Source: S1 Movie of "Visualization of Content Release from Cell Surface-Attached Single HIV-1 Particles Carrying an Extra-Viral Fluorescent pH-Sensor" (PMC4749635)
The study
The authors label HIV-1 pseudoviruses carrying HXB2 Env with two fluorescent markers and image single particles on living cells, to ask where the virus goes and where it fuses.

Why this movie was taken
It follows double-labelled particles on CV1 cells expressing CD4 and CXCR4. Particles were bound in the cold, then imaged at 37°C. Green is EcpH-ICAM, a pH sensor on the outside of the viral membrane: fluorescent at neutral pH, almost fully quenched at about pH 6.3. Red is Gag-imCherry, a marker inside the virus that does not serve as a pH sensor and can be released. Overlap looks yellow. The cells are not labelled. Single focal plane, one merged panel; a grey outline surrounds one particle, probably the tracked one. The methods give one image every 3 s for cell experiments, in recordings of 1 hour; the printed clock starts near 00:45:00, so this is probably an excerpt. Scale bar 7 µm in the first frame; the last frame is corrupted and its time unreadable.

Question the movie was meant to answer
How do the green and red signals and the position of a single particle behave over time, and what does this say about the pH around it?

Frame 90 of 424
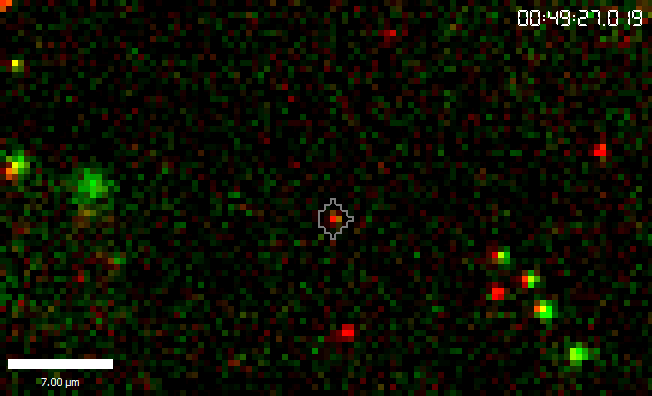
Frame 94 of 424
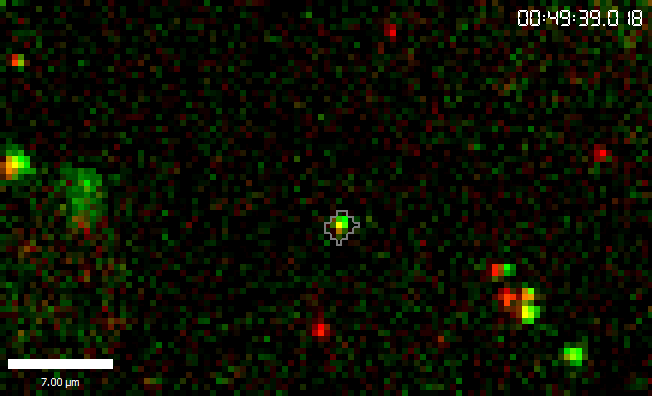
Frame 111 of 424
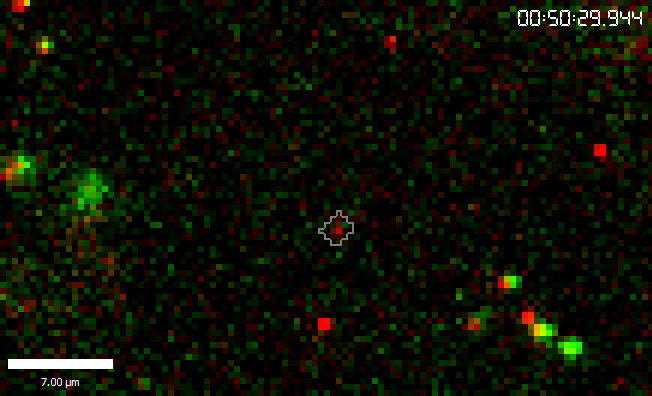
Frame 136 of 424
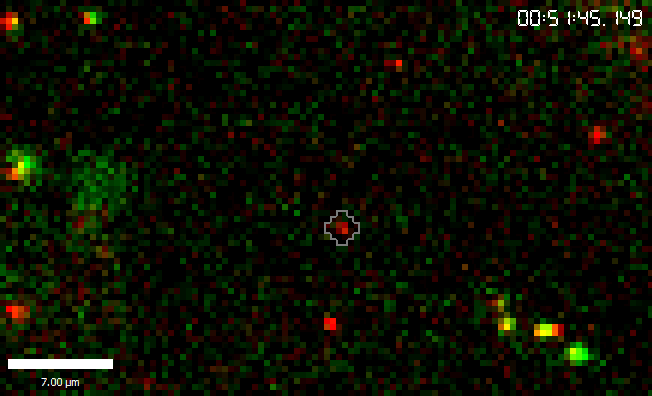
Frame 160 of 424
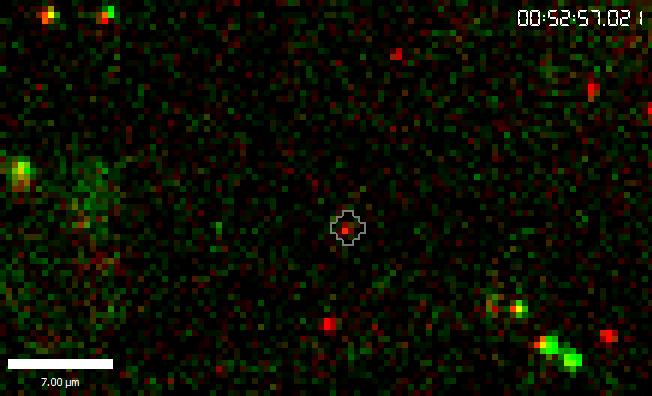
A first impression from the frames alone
Re-acidification starts within tens of seconds and looks faster than the first acidification. Frames: the first loss takes about 15 s; the second is complete in at most about 9 s (frames 94-97) and the third in 6-9 s. The neutral phases last only about 12-15 s and 33 s. Inference: a virion returned to the surface would have to be re-internalised into a new vesicle that then acquires pumping capacity, which seems demanding on this schedule. A compartment that keeps its V-ATPases and reseals explains fast re-acidification more simply. This helps separate transient opening from full recycling.

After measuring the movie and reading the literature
HIV particle's surroundings turn acidic again within seconds
One HIV particle on or in a cell twice flipped from acidic to neutral surroundings and then turned acidic again in roughly 2–7 seconds, faster than the 15–20 seconds of the first loss in the clip; why is untested, and the paper's two other example particles disagree on whether later losses are faster.

What could not be tested comes first. Nothing in this material marks the cell surface, a fusion pore or proton pumps, sampling is 3 s, and only one particle can be measured. The mechanism is therefore open, and one of the paper's two other traces contradicts any general rule.

What is seen is solid for that one particle. Its green sensor goes dark in acid while its red core marker persists. Green returns twice, each time within one frame interval, lasts about 12 and 33 s, and is lost again. Neighbouring green particles do not step at those frames. Two of two later losses are faster than the first in the excerpt: fits give about 3 and 4–5 s against 15–19 s, and a separate measurement with the brightness ceiling lowered gives 2–7 s against 17–21 s. So display clipping does not create the order, though the exact fast values are beyond the sampling. A simulated 15 s loss was never mistaken for 6 s or less. The published trace of the same particle agrees. The excerpt begins at 45 min, so its first loss may not be the virion's first.

Beyond this particle, Fig 4D has a slow first and an abrupt last loss, but in Fig 4C the later loss is no faster: two of three plotted particles.

The reader argued that such speed favours a compartment that reseals with its pumps. The short neutral dwell fits, and displacement at recovery 2 and losses 2 and 3 is ordinary (0.14–0.18 µm). But around recovery 1 the particle shifts 0.51 µm, at its 97th percentile, starting a few frames earlier, as trafficking would. Low movement elsewhere does not separate resealing from local re-uptake, and merger with a ready-acid endosome would quench just as abruptly without retained pumps. The sensor is partly dimmed at pH 6.8 and nearly dark at 6.3, so without calibration the loss time is not a pH rate. I put resealing at 0.35, with re-internalisation and merger at 0.25 each.

Much of this is in the paper. Fig 4B marks the three quenches; the text proposes recycling and re-internalisation; Fig 2A draws the recycled virion in an open cup with a direct arrow back to the acid endosome. I found no comparison of loss rates in the passages read. Neuronal receptor vesicles are known to open, reclose, re-acidify and reopen. What remains new is the measured contrast in one virion. Surface imaging with fast external pH steps on many blinking particles would decide.

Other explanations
1. Recycling to the surface and fresh endocytosis (authors' text), p ~0.25. For: fast full recovery; movement before recovery 1; blinking needs CD4 and is abolished by BafA1; Fig 4C's long bright phase. Against: ~12 s at neutral pH followed by quenching in ~3 s is short for making and acidifying a new vesicle (inference).
2. Neutral vesicle or pit delivered into an already acid endosome, so loss is a mixing step, p ~0.25. For: near one-step loss here and at the end of Fig 4D; needs no retained pumps; Fig 2A draws a dashed arrow from an open surface cup straight to the acid early endosome. Against: no second object visible, though cells are unlabelled, so this is weak.
3. Closed endosome with transient proton leak or pump failure, p ~0.1. For: ordinary displacement at recovery 2. Against: complete recovery in ≤3 s needs a large leak.
4. Measurement artefact (clipping, focus, spot swap), p ~0.05. Against: order survives lower ceilings, red stays, bystanders do not step, and the published trace agrees.

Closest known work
Nearest: PMC4749635 (opened), same particle, trace and blinking; what is left is only the measured comparison of loss durations in this particle.
Nearest for mechanism: PMC4217495 (opened, passages): neuronal receptor vesicles with red plus pH-sensitive green tags open, close, re-acidify in place and reopen; bafilomycin alters the decay. Differs: receptors rather than a virion, TIRF, neurons; re-acidification there is variable and much slower than in synaptic vesicles. Left as new: a virion as possible cargo, not shown.
PMC6705249 (Jullié 2014): not available; known only through PMC4217495 and PMC10400899.
PMC10400899 (opened, passages): review; vesicles visible for seconds through kiss-and-run.
PMC4065388 (opened, passages): same sensor on avian retrovirus; acidification linked to Rab5; no cycling in matched passages.
PMC10510587 (opened: first 12,000 characters plus a term search with no match): later HIV triple-label study; no blinking in the part read.

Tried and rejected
Further blinks of the outlined particle: only f60 (3.1 SD) and f158 (4.5 SD) exceed 3 SD in the acid state; f158 is a faint one- to two-frame flicker, not claimed.
Low motility as proof of resealing: rejected, because recovery 1 is at the 97th displacement percentile.
'Later losses are always faster': rejected as a rule, Fig 4C opposes it.
Bystander red spots tracked in S1 and S2: the tracker recovers the known blinks (91-97, 172-188); other switches were not individually checked and some lie in the crowded lower-right group, so none is counted.
Unscrambling frames 302-424 by autocorrelation: only the frame width came out. Digitising Fig 4: figure files not found in the sandbox, so 4C,D durations are by eye.

